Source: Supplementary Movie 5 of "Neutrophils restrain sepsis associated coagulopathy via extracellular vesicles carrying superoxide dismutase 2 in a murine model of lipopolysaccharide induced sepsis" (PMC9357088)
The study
The authors give mice a lethal dose of LPS and ask how circulating neutrophils, transferred from other mice, affect clotting, blood vessels and survival.

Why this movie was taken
It is one of a set of liver blood-flow movies comparing treatments. This mouse (C57BL/6J) was pretreated with argatroban, a thrombin inhibitor used as a control drug, then given lethal LPS, and was imaged 1 h after LPS. It received no transferred neutrophils as far as the caption says. Two-photon imaging in the living, anaesthetised mouse. Green: FITC-dextran, labelling blood vessels. Red: injected DiD-labelled red blood cells, used to follow blood flow. Single panel. Described as real-time, acquired at 30 frames per second; no clock is printed. Scale bar 100 µm. The paper speaks of red cell 'trajectory' but does not say whether red is shown as momentary positions or as accumulated tracks.

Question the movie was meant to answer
Where do labelled red cells travel within the liver vessels after this treatment, and how much of the vessel network do they cover?

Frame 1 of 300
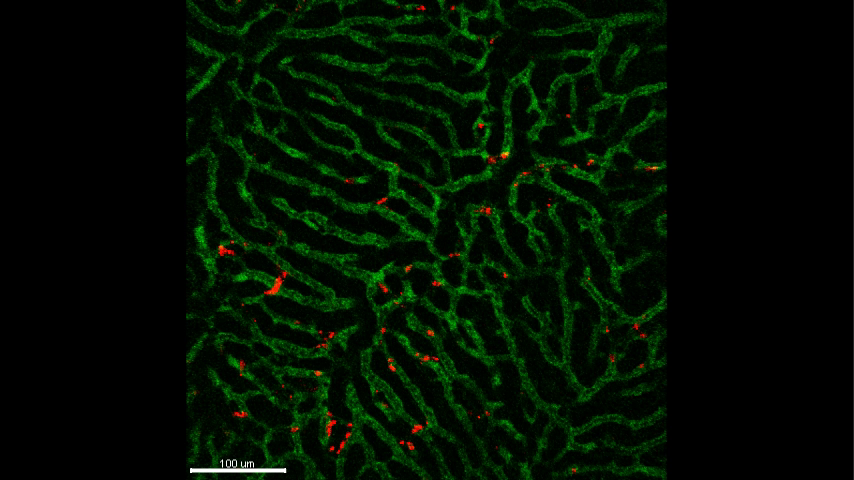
The liver's microcirculation is a mesh of sinusoids, capillaries roughly one red cell wide or slightly wider, running between plates of hepatocytes. Portal and arterial blood normally enters at the lobule edge, filters through this mesh and drains into a central venule. FITC-dextran in the plasma outlines the sinusoids, while the unlabelled hepatocyte plates stay dark. Several sinusoids converge on dim gaps that are probably venules or their surroundings, but anatomy alone does not tell me whether they are portal or central.

LPS is known to induce tissue factor and thrombin generation, and the resulting fibrin and platelet clots can plug sinusoids. Argatroban blocks thrombin directly, so this mouse tests how well red cells perfuse the network when that step is inhibited.

One hour after LPS, tracer fills a largely continuous network, so plasma has reached most sinusoids in view. That does not prove they are flowing now, since dextran can remain in a stalled vessel. DiD-labelled red cells, only a fraction of all red cells, are scattered across many branches, more densely toward the lower left. Some patches are longer than a single mouse red cell (about 6 µm), so they could be cell groups, motion streaks or stalled aggregates. Only later frames can separate passing cells from arrested ones.

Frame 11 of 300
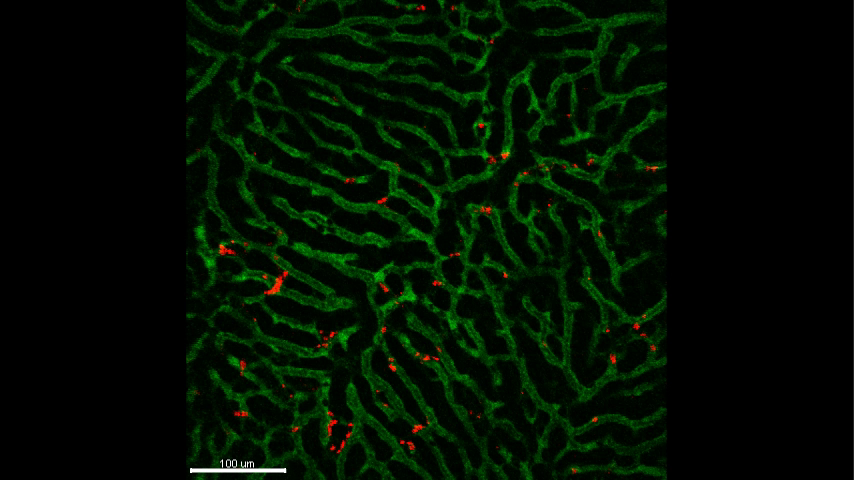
Two populations of DiD signal now separate, one moving with the blood and one staying put. Some labelled cells are seen once and are gone by the next view, such as the cell on the small sinusoidal loop near the centre, while others turn up in previously unmarked branches, including several on the right. DiD therefore shows momentary positions here rather than accumulated tracks, and these branches are carrying red cells. The cells move too far between views for me to match them or read flow direction.

Most of the conspicuous patches, including the large one on the left and the clusters toward the lower left, hold their shape and place over about a third of a second at the stated rate. The lower-left density is thus mostly retained material, not heavier traffic. These may be arrested red cells, or labelled cells and debris held by Kupffer cells, the macrophages lining sinusoids; no marker distinguishes them. Thrombin inhibition need not prevent either, and a patch alone does not prove its sinusoid is blocked.

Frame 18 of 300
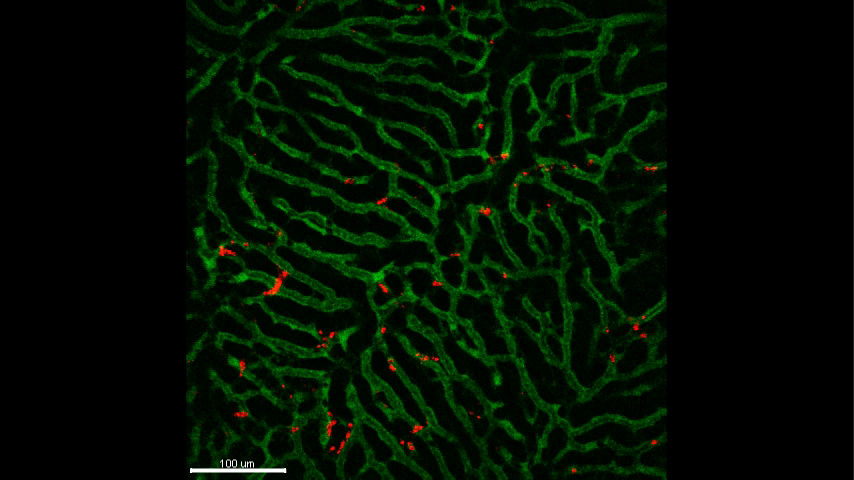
Red cells are still crossing the network, and an unlabelled cell that had been stuck now lets go. In the sinusoid left of centre that splits into two limbs around a dark island, a dark, cell-sized body sat in the lower limb from the start. Over about 0.1 s at the stated rate it slides away from the centre of the field and is gone, and FITC-dextran fills its place. It was probably a leukocyte, or a deformed red cell, wedged in a narrow limb. A second dark body in the upper limb stays put, yet DiD-labelled cells appear in the same sinusoid, so it did not block flow.

Elsewhere a labelled cell appears briefly beside a retained patch left of centre, and another on a right-hand branch just beyond a small persistent spot. Both are gone by the current view, so those spots probably don't fully block flow, though a side branch could supply the cells.

The large left patch, the lower-left clusters and the spots on the arched sinusoid hold their places without visible growth. Open flow fits thrombin inhibition, but this mouse alone cannot show that argatroban preserved it.

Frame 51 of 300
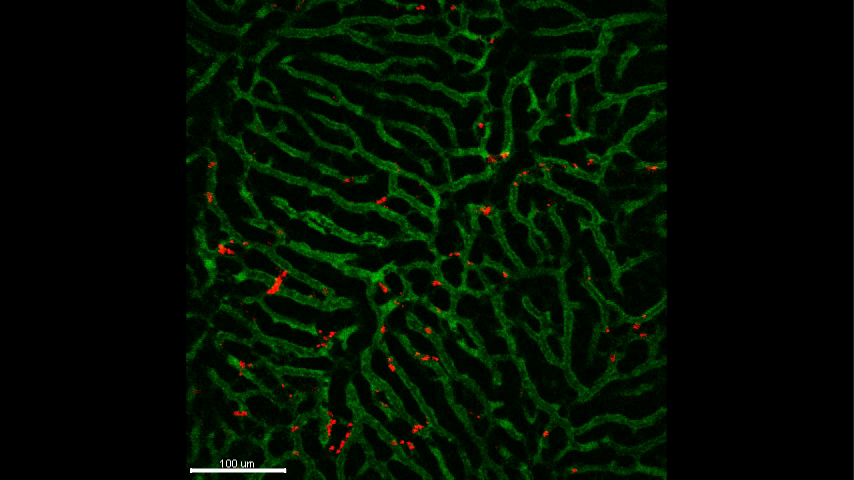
Flow in one sinusoid left of centre collapses within a few frames. Until about 1.5 s at the stated rate its FITC-dextran was even, as in fast flow, and single DiD-labelled cells flashed through it. Then the dark body held in its upper limb breaks free and moves away from the centre of the field, and within about 0.1 s the lumen shows distinct, cell-sized dark gaps that shift only slowly. These are probably unlabelled red cells, perhaps with leukocytes, that have almost stopped. Something may have lodged at the central end as the held cell left, but no marker shows a plug, and so sudden a stop fits a trapped cell better than a growing clot.

The parallel sinusoid keeps running. One labelled cell can be followed there over five views, moving away from the central junction by roughly 10–35 µm per view, so blood enters these branches from the centre.

Below and right of centre another labelled cell stops at a narrow branch mouth for about 0.6 s, then moves on some 25 µm in one view. Arrests here can thus be brief. The retained patches hold their places.

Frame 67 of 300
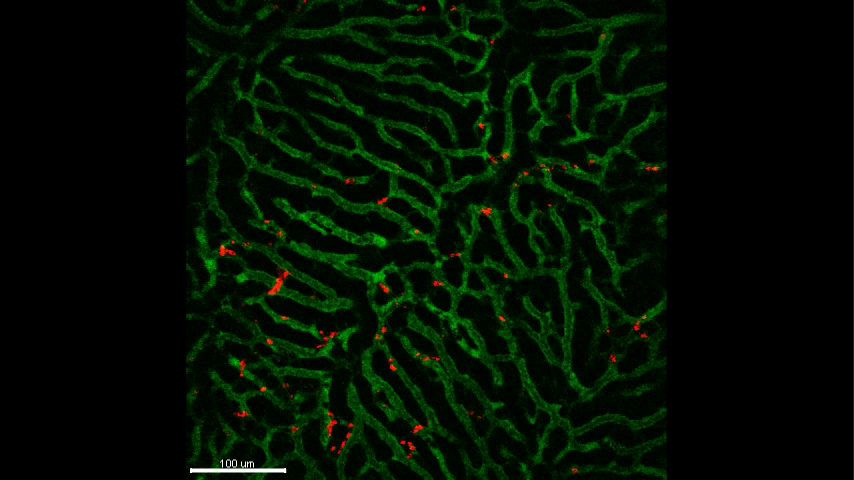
Blood in the mottled sinusoid left of centre is nearly stopped but not locked into a plug. Its dark, cell-sized gaps keep their order and creep together away from the centre of the field, at roughly 10–25 µm/s at the stated rate. Behind them, at the central end, a plug of bright, cell-free plasma lengthens from about 8 to 15 µm. Plasma therefore enters from the centre and pushes the cell column outward while red cells are kept out, as a trapped cell or a very narrow inlet would do. A rigid clot along the lumen would not creep like this. A second sinusoid, below centre, now looks mottled too, so slow flow is not unique to one branch.

Neighbouring sinusoids carry faster traffic. Both labelled cells on the left-edge sinusoid have gone, and others have reached branches in the lower left, near the centre and at upper right. The hairpin-shaped sinusoid beside the large retained patch carries several labelled cells; one is followed for three views along its lower limb, outward past the patch, so that patch does not stop its red cell supply. Retained patches neither shift nor clearly grow.

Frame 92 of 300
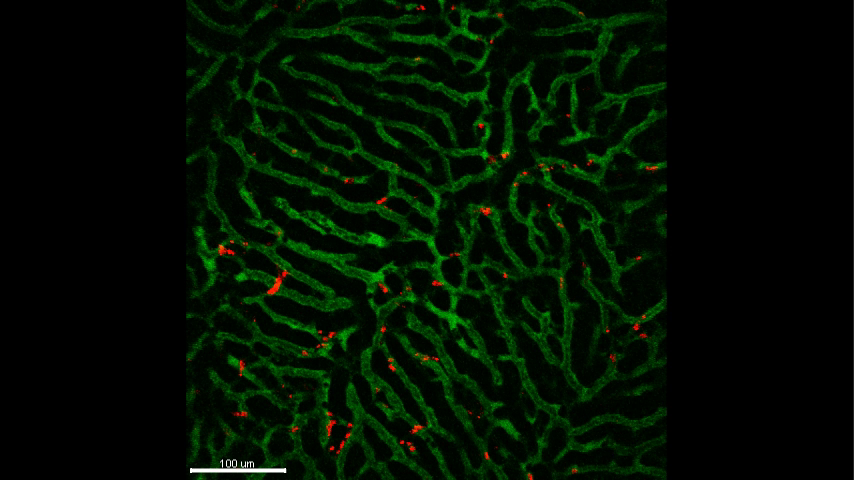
Red cells keep spreading through the network while slow flow comes and goes locally. Over about 0.8 s at the stated rate, the sinusoid next to the mottled one briefly brightens and turns grainy, then evens out and carries a labelled cell outward, away from the central junction, about 30–40 µm per view; it probably slowed and recovered. Below centre, the second mottled branch now holds brighter, more uniform FITC-dextran, which suggests that plasma poor in red cells has replaced its cells. Unequal sharing of cells and plasma at branch points is common in capillary networks.

The first mottled sinusoid has not cleared. Its column of unlabelled cells still creeps outward, now nearer 10 µm/s, and the cell-free plasma at its central end has grown to over 20 µm. One dark spot beside the split stays exactly in place while the cells drift past; it is probably an adherent cell or a tissue pillar rather than part of the stalled blood.

Labelled cells reach further branches at upper left and right. One lower-left sinusoid leading toward a retained cluster receives cells repeatedly, so it remains supplied. The retained patches do not visibly grow.

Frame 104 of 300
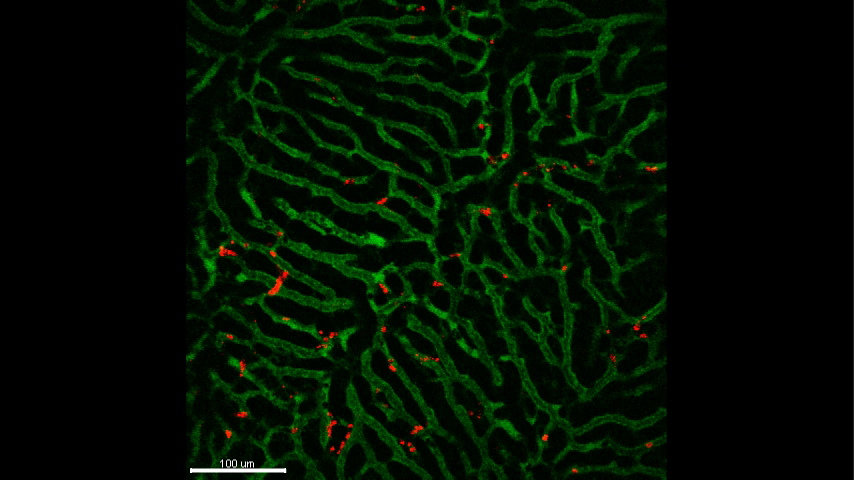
A sinusoid below the centre switches from cell-poor plasma to blood carrying more red cells. Its junction and side arms are bright with FITC-dextran at first, then dim within about 0.1 s at the stated rate, as a DiD-labelled cell passes through, and stay dimmer, while a neighbouring arm keeps its bright plasma. Unlabelled red cells displacing tracer would explain this and support the idea that cells and plasma divide unevenly at branch points. A small shift in focus could dim the vessel too, but nearby sinusoids hold their brightness.

The first mottled sinusoid is still being emptied slowly from its central end: its cell-sized gaps drift outward at under 10 µm/s, past the one dark spot that never moves, and cell-free plasma follows them. No labelled cell has entered it since it stalled. Labelled cells pass briefly through sinusoids converging on the dim gap at lower left, and new ones occupy branches at lower left and lower right. Another labelled cell re-enters the sinusoid leading to a retained cluster. Retained patches, now followed for over 3 s, do not visibly enlarge; that is too short to judge clot growth.

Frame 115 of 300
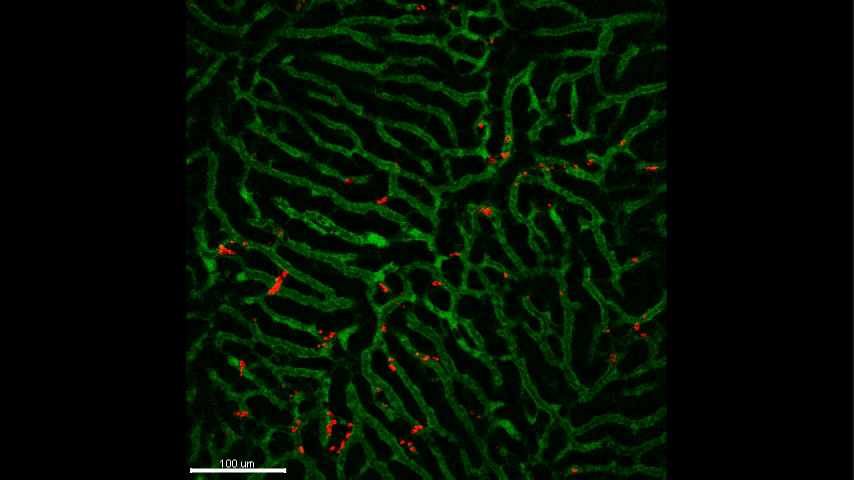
A second sinusoid now slows sharply: the one descending right of centre. About 0.1 s into the interval at the stated rate its even FITC-dextran breaks into cell-sized dark gaps, and a front of bright, cell-free plasma starts down it from its upper end at roughly 60–80 µm/s, driving the cells ahead. As in the mottled sinusoid, plasma gets in while red cells are kept out, which suggests a cell caught at the inlet.

Other changes reverse. Below centre, the junction and arms that had dimmed carry brighter FITC-dextran again, so the earlier influx of red cells was a batch lasting about 0.4–0.5 s. The sinusoid beside the mottled one again turns grainy, then evens out within about 0.2 s. The mottled sinusoid itself still creeps outward at about 6 µm/s.

Fast traffic continues. One labelled cell is followed over four views through the ring-like junction and down the branch beneath it, close by a retained spot, at about 18–35 µm per view, and another runs outward along the hairpin's lower limb. Neither joins a retained patch, and the patches keep their size and position.

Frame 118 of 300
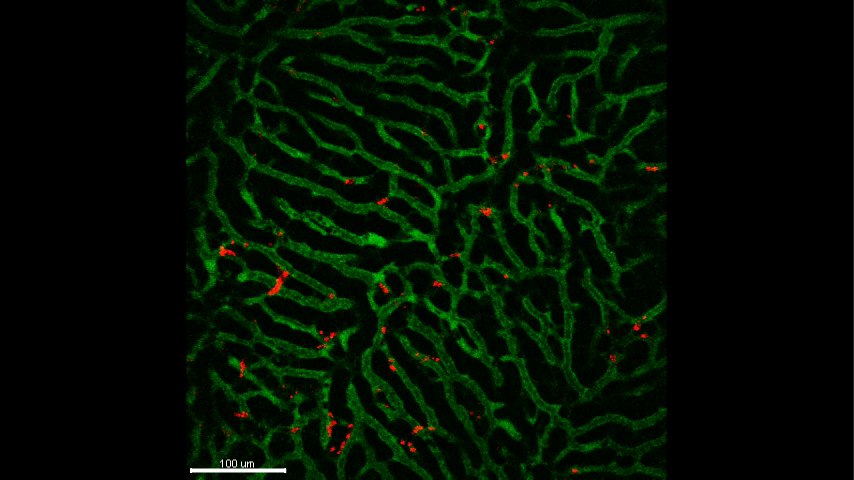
The newly slowed sinusoid right of centre keeps filling with cell-free plasma. Its bright FITC-dextran front advances down the curve toward the junction over these views, at roughly 80–90 µm/s at the stated rate, with dark, cell-sized gaps retreating ahead of it. That is several times slower than red cell speeds measured in rat sinusoids, about 0.4 mm/s (PMC1550823), yet far faster than the nearly stagnant mottled sinusoid, whose cells move only a few µm/s. Slow spells therefore differ in depth from branch to branch.

Fast-moving red cells still turn over completely from one view to the next. Labelled cells on the upright sinusoid right of centre and on several right-hand branches are gone one view later, and others appear lower on the right and near the hairpin's bend. Cells followed in earlier intervals covered about 20–35 µm per view, so losing them between views is expected; that is 0.6–1 mm/s at the stated rate, which is fast for sinusoids, so the true interval may be longer. A labelled cell now lies beside a retained cluster below centre; one view cannot show whether it is passing or sticking.

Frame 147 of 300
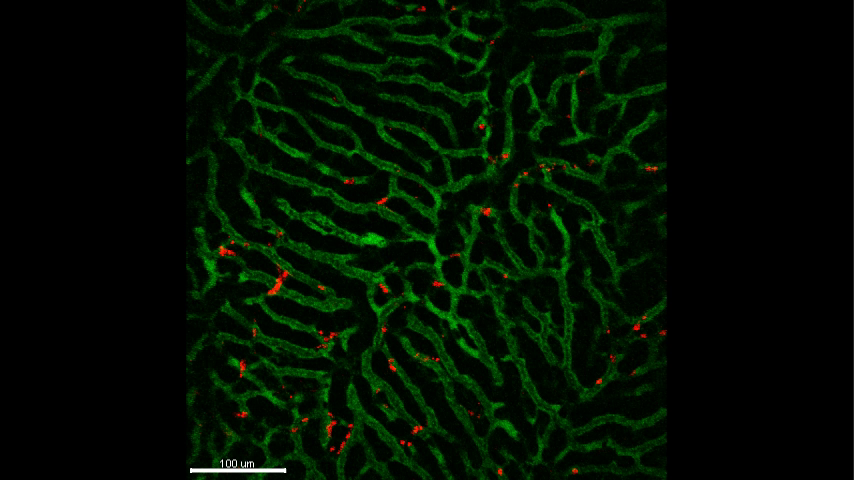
Retained material can let go as well as persist. In the cluster below centre, one DiD-labelled piece that had held its place since the start, over 4 s at the stated rate, shifts and is gone within a few views, and FITC-dextran brightens where it lay. It was probably a red cell or aggregate loosely caught in the lumen rather than engulfed. The labelled cell that lay beside the neighbouring patch had already gone by the next view, so that one was in transit.

Right of centre, the plasma front reaches the lower end of the slowed sinusoid, which stays bright; no labelled cell is seen along it after the slowing, so red cells probably still bypass it. In the plasma-filled arm below centre, a lone dark cell crawls toward the junction at about 20–25 µm/s and leaves.

The mottled sinusoid keeps creeping outward from its plasma-filled central end. A thin tracer-filled channel links that end to the neighbouring junction. Because plasma builds up there and pushes the cells away, this channel is probably a narrow inlet, too tight for red cells, although a vessel leaving the optical section could look equally thin. Elsewhere labelled cells still cross the hairpin, the left-edge sinusoid and the ring-like junction.

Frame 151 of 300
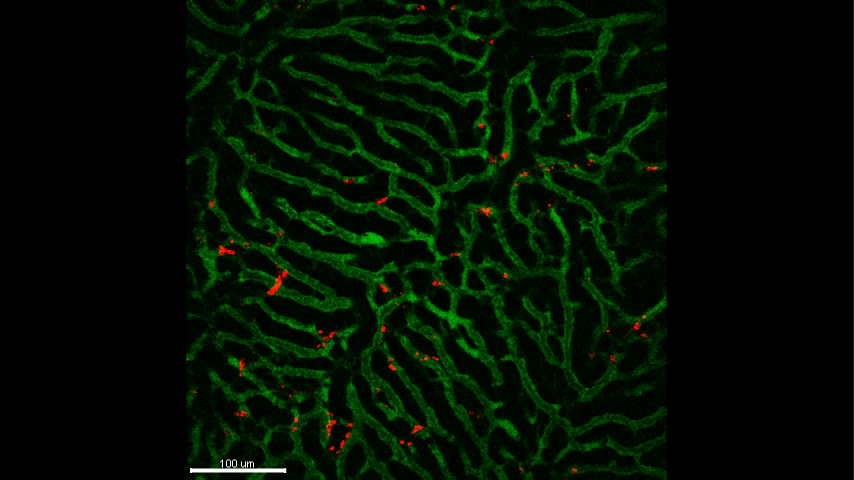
Red cells are now seen slipping directly past retained material without being captured. Over about 0.13 s at the stated rate, a DiD-labelled cell comes up against the patch left of centre, making it look larger for a single view, then is gone, leaving the patch at its former size. Others briefly mark the arch of the ring-like junction and the sinusoid descending from the central patch, while new ones reach the left-edge sinusoid and the ring's lower branches. Through these branches at least, blood still passes close to retained cells. One lower-right cell may have moved roughly 10–15 µm between two views, a plausible sinusoidal speed at 30 frames per second, but a second labelled cell nearby makes the match uncertain.

The mottled sinusoid looks unchanged over so short a time because its cells drift only a few µm/s. Its bright plasma end and thin tracer link persist, as expected if a narrow inlet is feeding plasma but excluding red cells. The slowed sinusoid right of centre also remains bright with plasma.

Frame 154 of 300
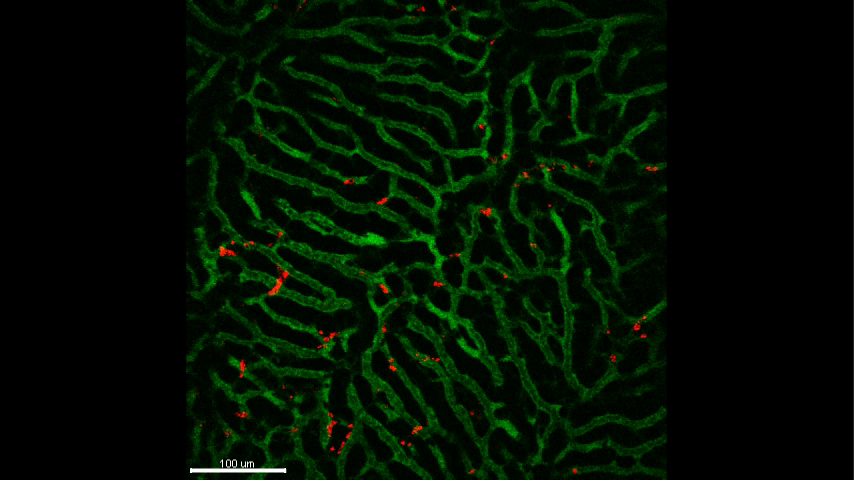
Plasma and red cells change places again near a branch point. Over about 0.1 s at the stated rate, the arm running down from the thin tracer link, which had just dimmed as a few unlabelled cells crossed it, brightens with FITC-dextran progressively along its length, as cell-poor plasma would on entering. That suggests flow down the arm, away from the link. The junction below centre and its plasma-filled side arm hold about the same brightness, so this exchange is local. The mottled sinusoid keeps its gaps and bright end, its cells drifting too slowly to shift visibly in this time.

DiD-labelled cells pass briefly through the hairpin's upper limb and the start of a long sinusoid at upper left, then others appear above the ring-like junction and on a right-hand branch. One now lies near the left-edge patch, and a single view cannot tell passage from sticking. The other retained patches do not visibly grow.

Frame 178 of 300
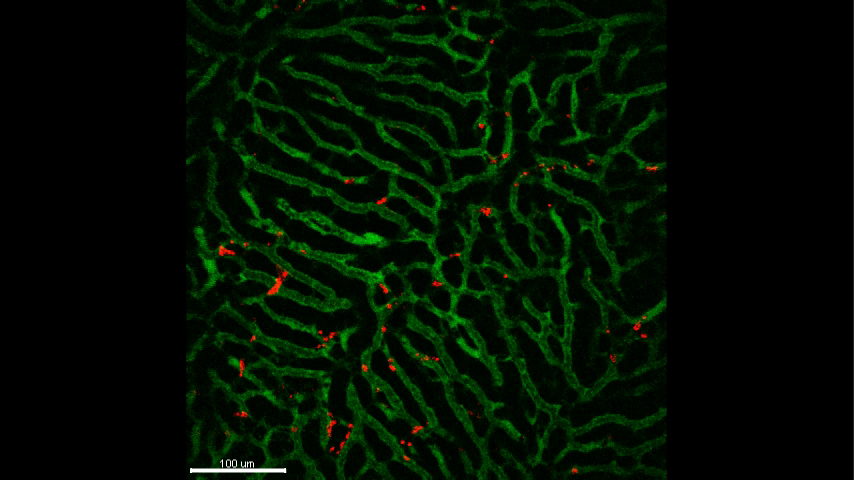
A stalled sinusoid starts carrying red cells again. The arm below centre that had held almost pure, bright plasma for about 3 s at the stated rate fills with dark, moving cell gaps about half a second into this interval, and its FITC-dextran falls by nearly half. Whatever kept red cells out has cleared or been bypassed, without any visible intervention, so this was a reversible slow spell rather than a fixed clot.

The mottled sinusoid left of centre does not recover. Its cells still creep outward at about 3–6 µm/s and its cell-free plasma end now exceeds 30 µm, while the thin tracer link keeps its brightness. The arm running down from the link's junction dims late in the interval, probably as red cells enter it, yet the link does not follow.

Fast traffic continues. Two DiD-labelled cells appear together on the lower-left sinusoid leading to a retained cluster and are gone by the next view. The sinusoid descending below the ring-like junction carries labelled cells repeatedly, and one touches the large left patch for a single view. The patches do not visibly grow, so the poor flow remains local.

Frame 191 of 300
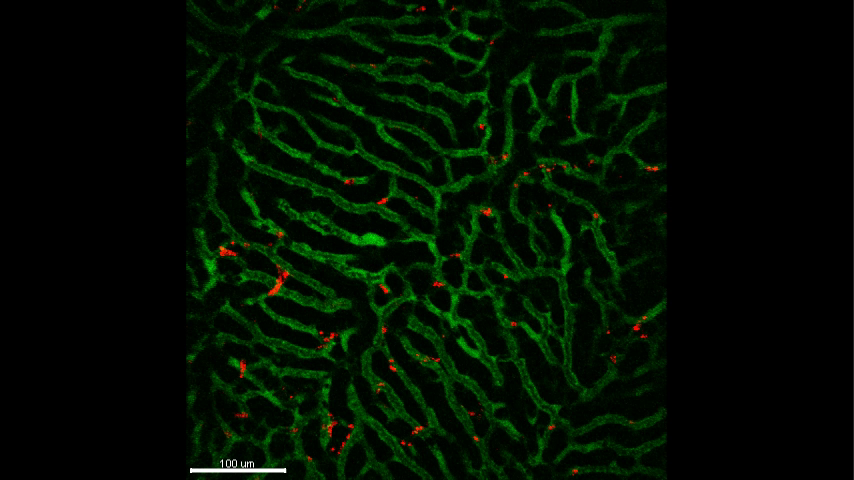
One DiD-labelled red cell stops at a branch mouth below and right of centre, the same place where another paused for about 0.6 s earlier before moving on. It arrives roughly 0.2 s into the interval at the stated rate and holds through the remaining views, about 0.2 s. While it sits there, FITC-dextran in the short sinusoid beyond it brightens by about a third, so plasma probably slips past the cell while other red cells are kept out. That shows how a single caught cell could produce the plasma-rich branches seen elsewhere. The repeated site suggests a narrow opening rather than random sticking, though adhesion to endothelium or a Kupffer cell is possible, and this view is too brief to call the arrest lasting.

Traffic continues around it. One labelled cell is followed over three views down from the ring-like junction, about 20–40 µm per view.

The mottled sinusoid still creeps outward with its thin link and bright plasma end intact, and its neighbour turns grainy again, suggesting another slow spell. Older patches do not visibly grow.

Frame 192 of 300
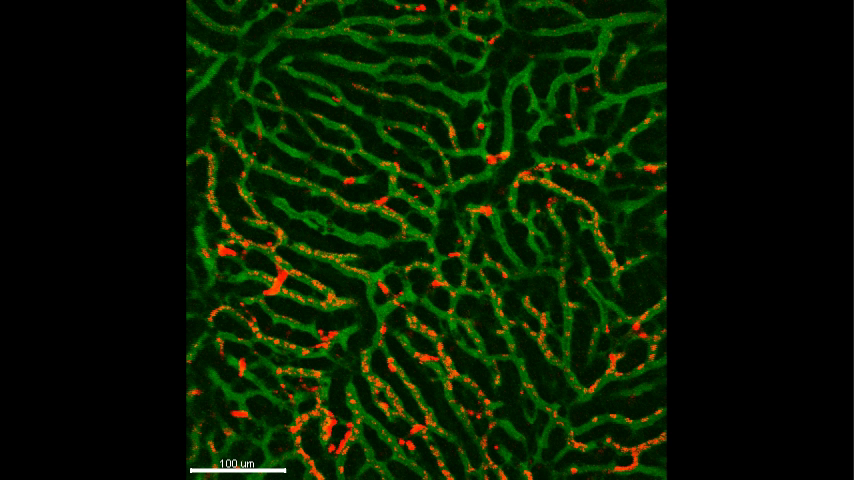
The liver did not change this much in one frame. DiD label now dots dozens of sinusoids at once, and FITC-dextran looks smoother, so the movie has almost certainly switched from momentary positions to an accumulated record, though over what period is not stated. Read that way, it maps where labelled red cells have been: both limbs of the hairpin beside the large retained patch, the arched sinusoid right of centre, and many branches in the lower half. Those routes were perfused past the retained material.

The map is a sparse sample. It marks roughly a sixth of the tracer-filled area and only about a quarter of the places that labelled cells visibly crossed in the live section, so it is not simply the live section added up, and an unmarked branch need not be unperfused. The mottled sinusoid left of centre has no track, although labelled cells did cross it before it stalled, while its neighbour is marked along about 70% of its length. That fits poor red cell entry during the recorded period. Several wide upper-right branches are also sparsely marked. Dense tracks at lower left show that label there was not only retained material.

